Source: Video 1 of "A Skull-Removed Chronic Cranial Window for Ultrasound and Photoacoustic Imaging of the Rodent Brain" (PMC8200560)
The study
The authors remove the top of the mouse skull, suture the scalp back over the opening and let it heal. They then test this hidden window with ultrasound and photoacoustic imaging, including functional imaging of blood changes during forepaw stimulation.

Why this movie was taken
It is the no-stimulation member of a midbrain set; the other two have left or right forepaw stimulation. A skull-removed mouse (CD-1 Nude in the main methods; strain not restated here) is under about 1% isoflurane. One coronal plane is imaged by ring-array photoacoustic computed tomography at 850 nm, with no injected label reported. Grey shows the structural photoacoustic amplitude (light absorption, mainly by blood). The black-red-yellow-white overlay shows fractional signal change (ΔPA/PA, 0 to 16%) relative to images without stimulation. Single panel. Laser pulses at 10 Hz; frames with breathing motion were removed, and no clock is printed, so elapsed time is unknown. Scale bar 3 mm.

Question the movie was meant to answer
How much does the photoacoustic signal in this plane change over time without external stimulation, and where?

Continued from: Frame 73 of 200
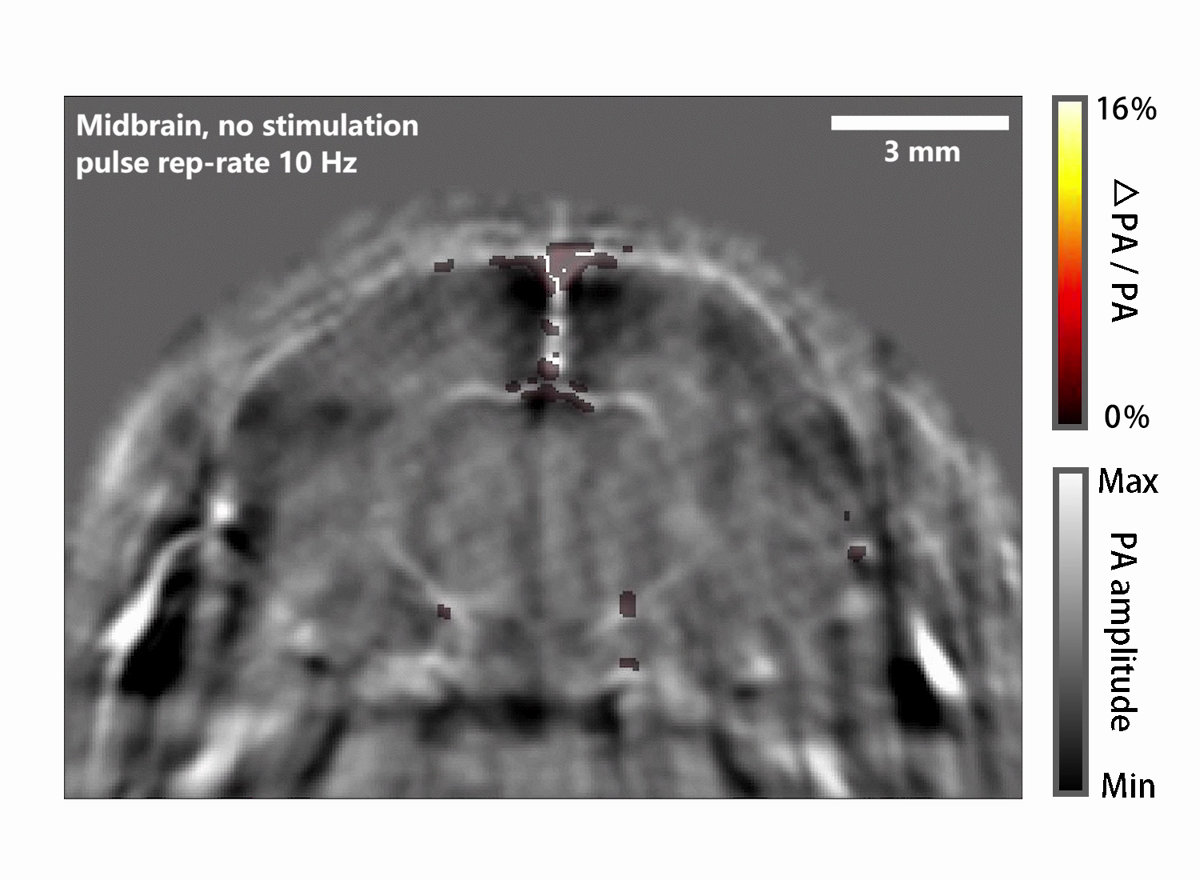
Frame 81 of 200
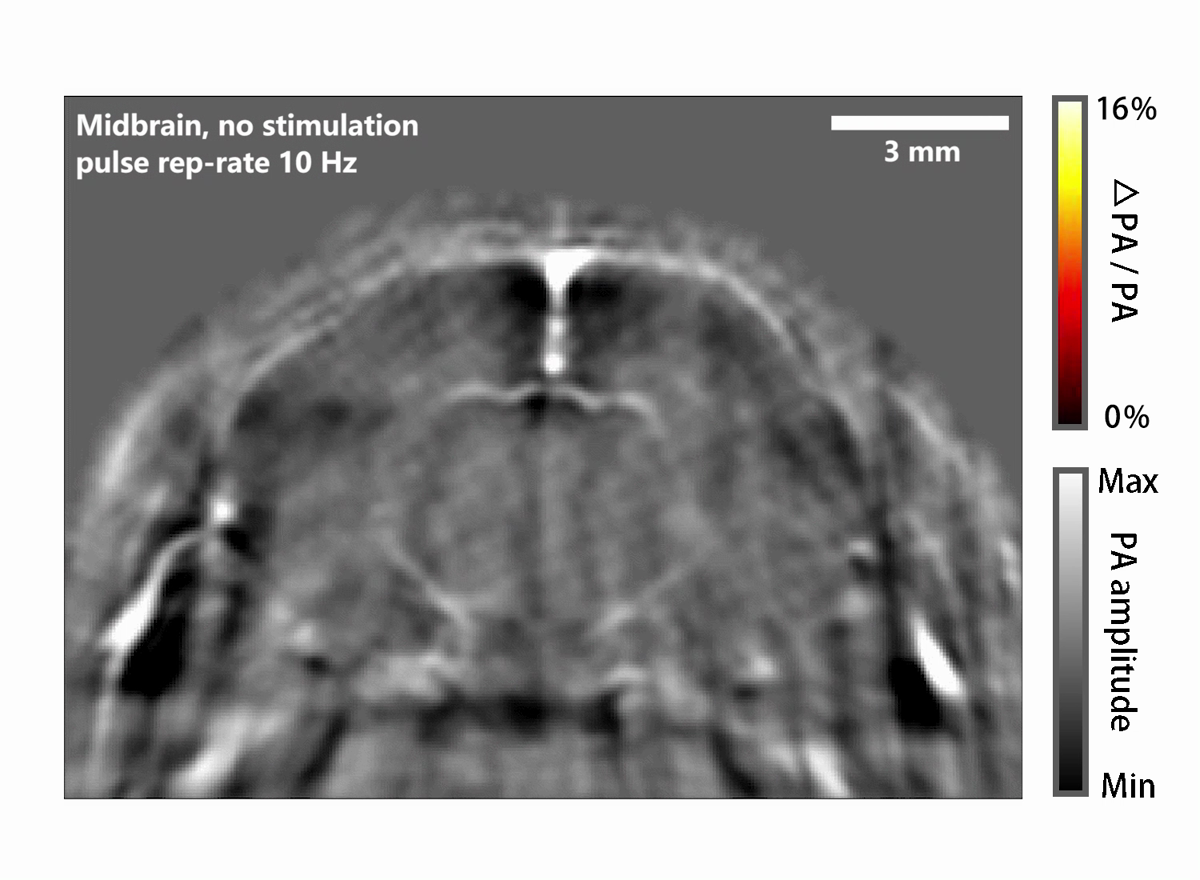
The midline vessels do not recover smoothly this time: they partly settle, rise again, and then return fully to baseline. By frame 76 ΔPA/PA has left the central arch and lingers only in patches on the presumed sagittal sinus and at the foot of the fissure vessels. At frame 78 it again covers nearly the whole sinus, its flanks and the arch, and by frame 81 it is gone everywhere.

The second rise also brings specks in both cortices, near the ventral vessels and beside the lateral vessel, all clearing together. Deep and midline changes therefore coincide again, partly restoring the brain-wide explanation I weakened at frame 73. A pressure pulse or residual breathing motion could do this, but so could a noisier acquisition.

Such fast reversals argue further against slow vascular drift. The cortical specks are small, scattered and bilateral, so they do not resemble a localized neural response, and the change stays near the bottom of the scale.

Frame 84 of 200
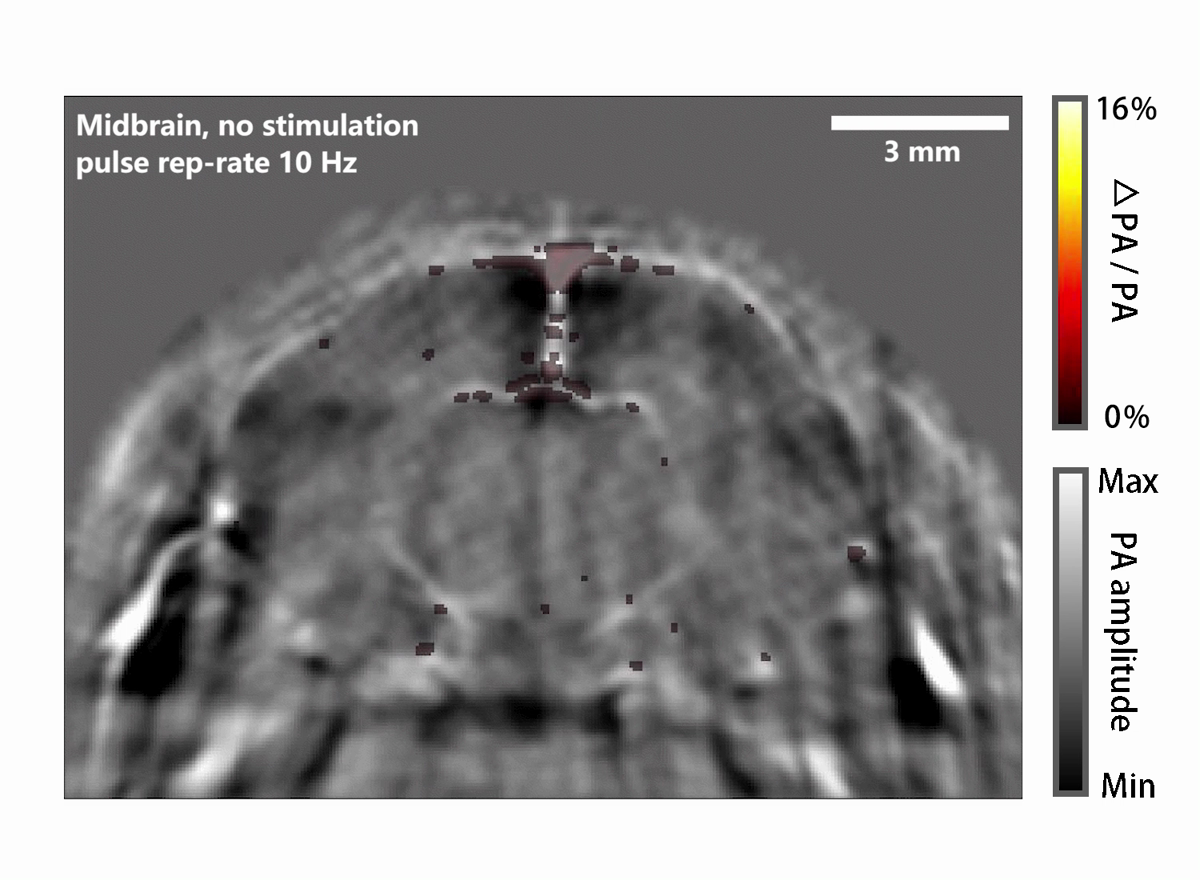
The midline vessels leave baseline again, within three frames of the blank state at frame 81. ΔPA/PA now covers the presumed sagittal sinus across its full width, its dorsal flanks, patches of the fissure vessels and the middle of the central arch, still near the bottom of the scale.

The sinus shows no unmarked seam this time, so a brief rise in venous blood volume fits somewhat better here than sideways displacement; vertical or out-of-plane motion remains possible. The bright top of the fissure vessels just below it stays unmarked, while bands farther down are marked, so signal strength alone does not decide where change appears.

Small specks also appear in both cortices, near the ventral vessels and at the recurring lateral vessel, again suggesting a shared pulse, residual motion or noisier acquisition rather than a local neural response.

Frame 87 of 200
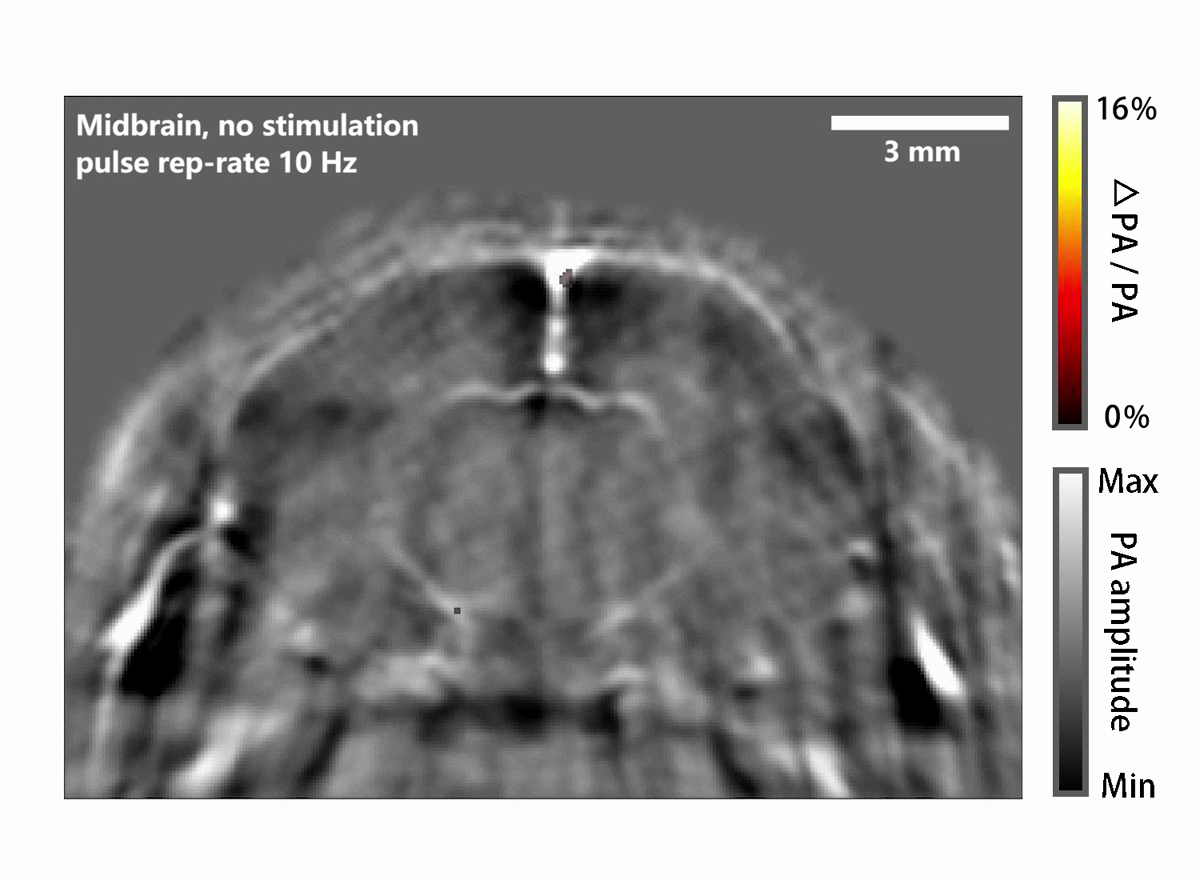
The midline vessels fall back to baseline together again, so the latest departure was brief and reversible. By frame 87 ΔPA/PA has left the dorsal brain surface, fissure vessels and central arch. It remains only as a small patch on one lower margin of the presumed sagittal sinus and a speck by one oblique ventral vessel.

The cortical specks and the lateral vessel clear in the same interval, which again favours a disturbance shared across the plane, such as a venous pressure pulse, residual breathing motion or pulse-to-pulse laser variation. Laser variation alone fits less easily, because a uniform change should also have marked the bright upper fissure vessels at frame 84, unless local noise or the display cutoff hid them.

The remaining sinus patch lies on a steep vessel edge, where slight motion or a small change in width would show, but one patch cannot decide between them. Cortex shows no regional response.

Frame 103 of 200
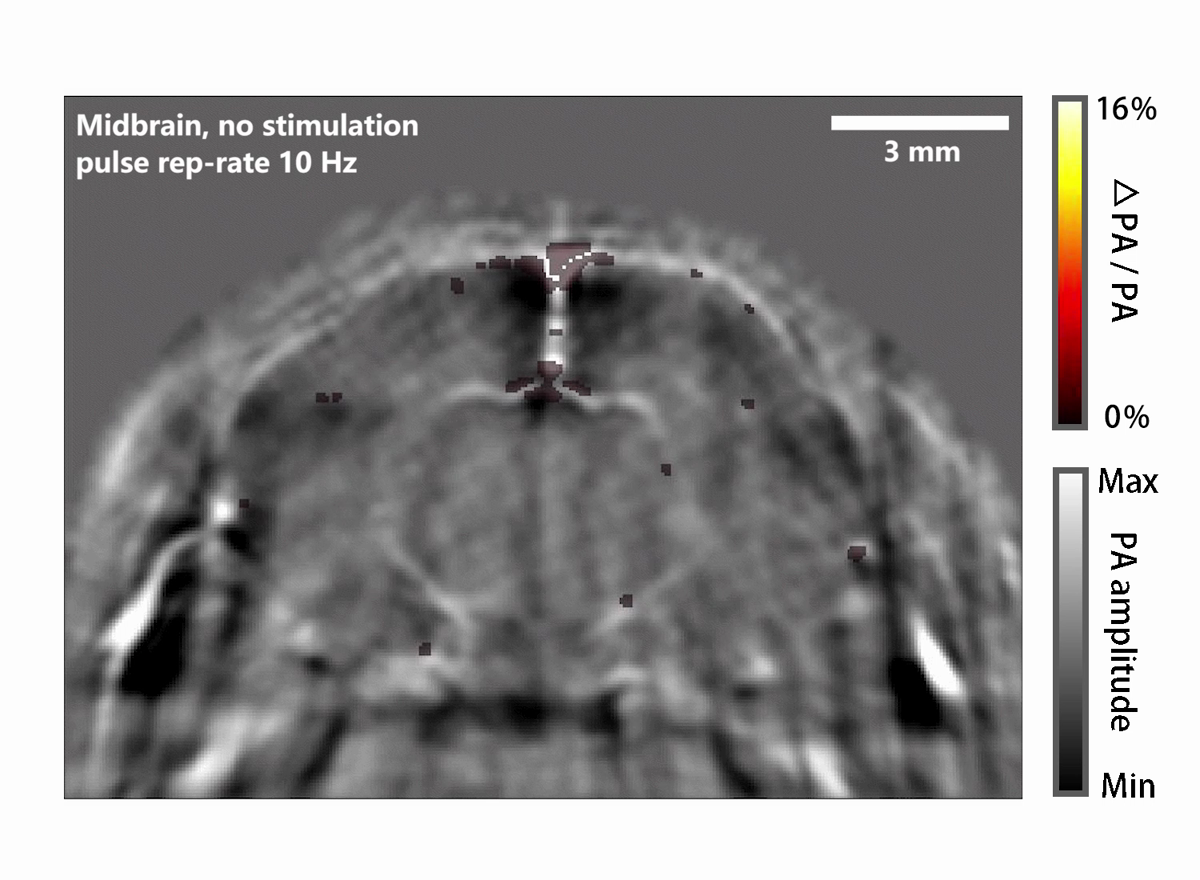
The midline vessels now swing repeatedly between baseline and the same low-level change: ΔPA/PA marks the sinus margins and fissure foot at frame 89, rises to a full pattern by 92, is gone from the midline at 95, partly returns at 98, clears at 100 and is full again at 103. The weaker states mark only parts of the presumed sagittal sinus and the foot of the fissure vessels, while the fuller ones add the dorsal flanks and central arch. That looks like one shared disturbance varying in strength, with the arch crossing the display cutoff last, rather than change spreading between vessels.

Arterial dilation driven by neurons usually takes about a second to develop, and spontaneous arteriole vasomotion cycles near 0.1 Hz [PMC11369082]. If each picture, held here for two or three frames, is one 10 Hz pulse, these picture-to-picture reversals are too fast for either. Cardiac pulsation, sampled only about once or twice per beat at this rate, is a candidate alongside residual motion and laser variation.

The lateral vessel stays marked at frame 95 while the midline is quiet, so local pulsation or noise contributes there. Cortical specks are scattered and inconstant, with no regional response.

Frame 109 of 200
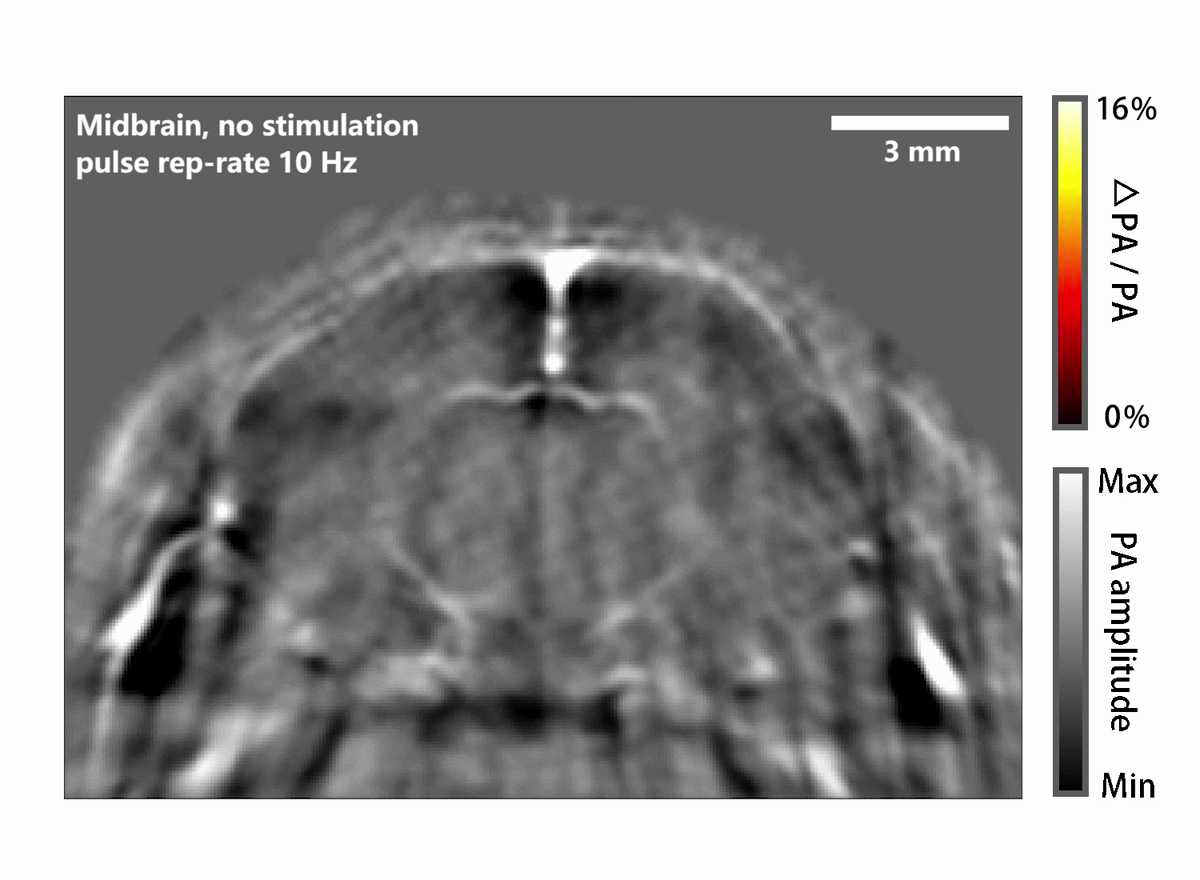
The midline vessels drop from the full pattern to baseline in a single step, and by frame 109 the whole plane is quiet. ΔPA/PA leaves the presumed sagittal sinus, its flanks, the fissure vessels, the central arch, the lateral vessel and the cortical specks together at frame 106, with no intermediate state.

As they clear, a small patch appears at the inner end of one oblique ventral vessel, stays through frame 108 and is gone at 109. Frames 106 to 108 are one held picture, so this deep site changes once, without the midline, probably through local pulsation or noise.

The earlier full patterns have likewise each lasted only one or two acquired pictures. Undersampled cardiac pulsation, residual motion or pulse-to-pulse laser variation is therefore likelier than sustained vascular change. Real time per picture remains unknown, and no regional cortical response appears.

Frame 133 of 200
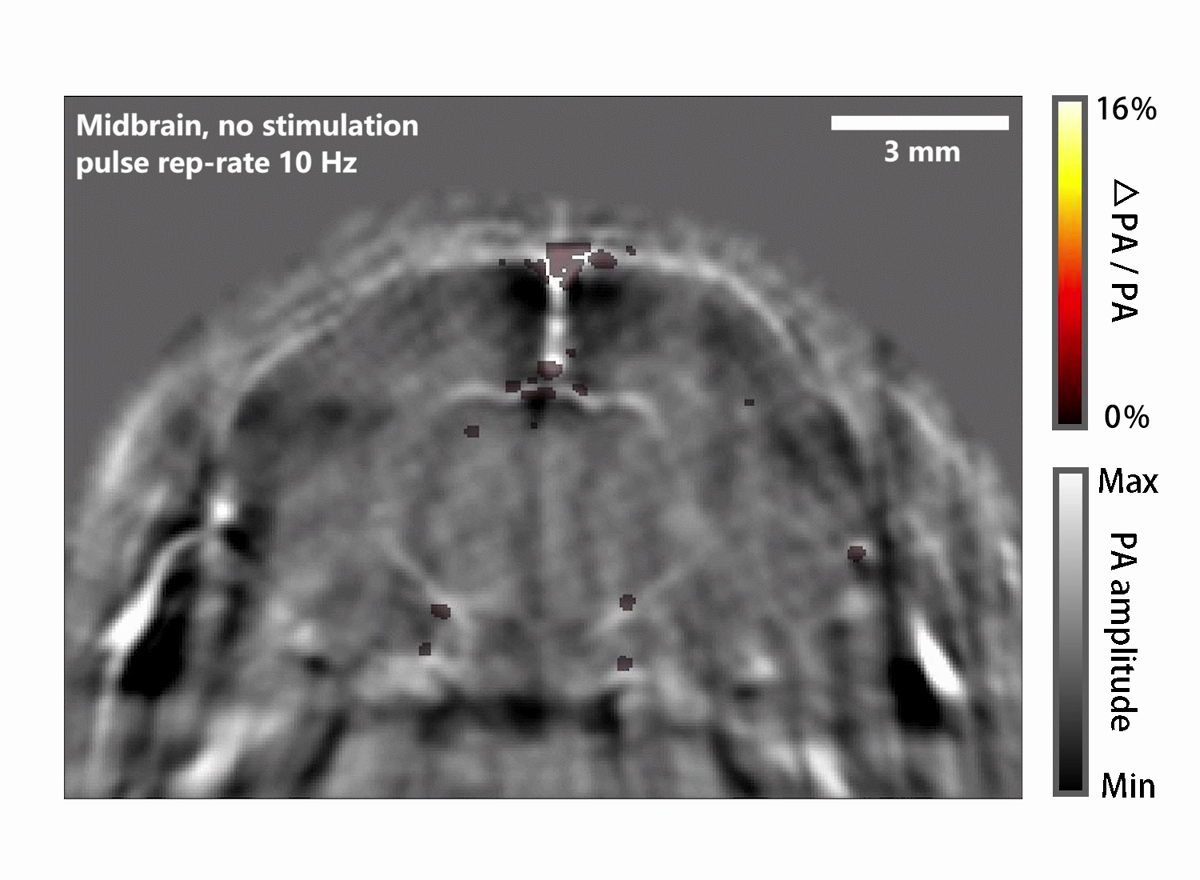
The midline vessels stay near baseline at first, then swing through two separate partial rises and a fuller one. ΔPA/PA marks only a small patch beside the presumed sagittal sinus at frame 114 and a speck at the foot of the fissure vessels at 117. By 120 it covers about a third of the sinus, parts of the fissure vessels and a trace of the arch. It is almost gone at 122, back in similar form at 125, and reduced to specks at 129. One side of the sinus is marked at 131, and most of it, with the fissure foot and the arch, at 133, still near the bottom of the scale.

The two partial rises favour the same side and upper part of the sinus, whereas at 131 the opposite side is marked. Displacement in a varying direction would do this more readily than a rise in blood volume filling the lumen, though uneven venous filling or noise near the display cutoff remains possible. Because the fissure foot was marked without the sinus, my frame 103 idea of one fixed pattern varying in strength looks too simple.

The inner end of one oblique ventral vessel is marked at 111 and again at 122 while the midline is quiet, supporting local pulsation or noise there. Cortex shows no regional response.

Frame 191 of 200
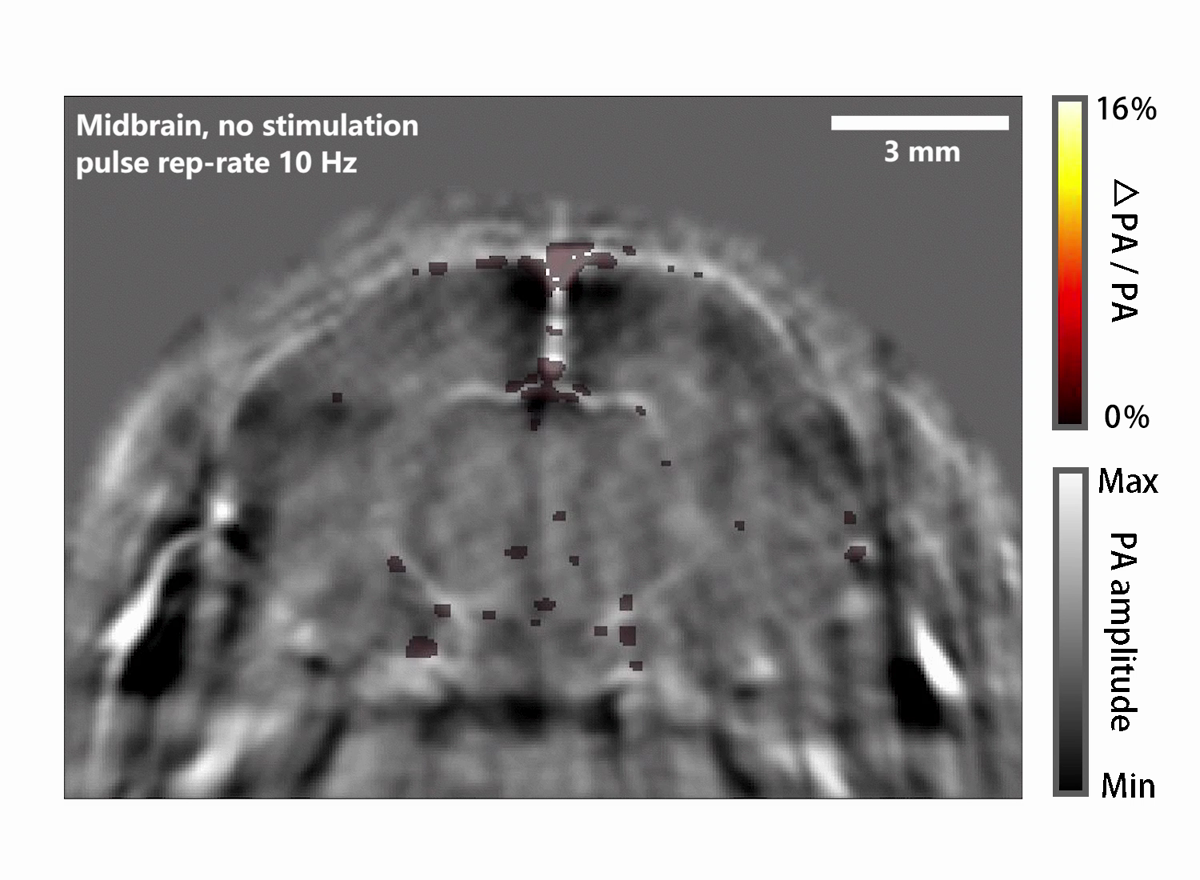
The midline vessels keep swinging between baseline and low-level change through this long stretch. After partial marking of the presumed sagittal sinus at frames 136 to 144, ΔPA/PA is absent at 147. Weak, partial patterns return around 153 and 158, and the plane is blank at 166. A fuller pattern at 175 marks about two thirds of the sinus, the fissure foot and the arch; another blank state follows at 183 and another partly full pattern at 186. At 191 the change covers most of the sinus, the dorsal surface and the central arch. Its total extent matches the widest earlier pattern, at frame 84, so there is no gradual build-up.

What distinguishes 191 is the deep tissue: specks multiply around both oblique ventral vessels and between them, more than in any earlier picture. Pulsation of deep vessels could contribute, but light weakens with depth, so noisier signal or a plane-wide disturbance such as laser variation or residual motion is at least as likely.

The change stays near the bottom of the scale and cortex shows no regional response. Unstimulated variation is thus concentrated in the midline vessels, with scattered deep flicker, a background any forepaw response must exceed.

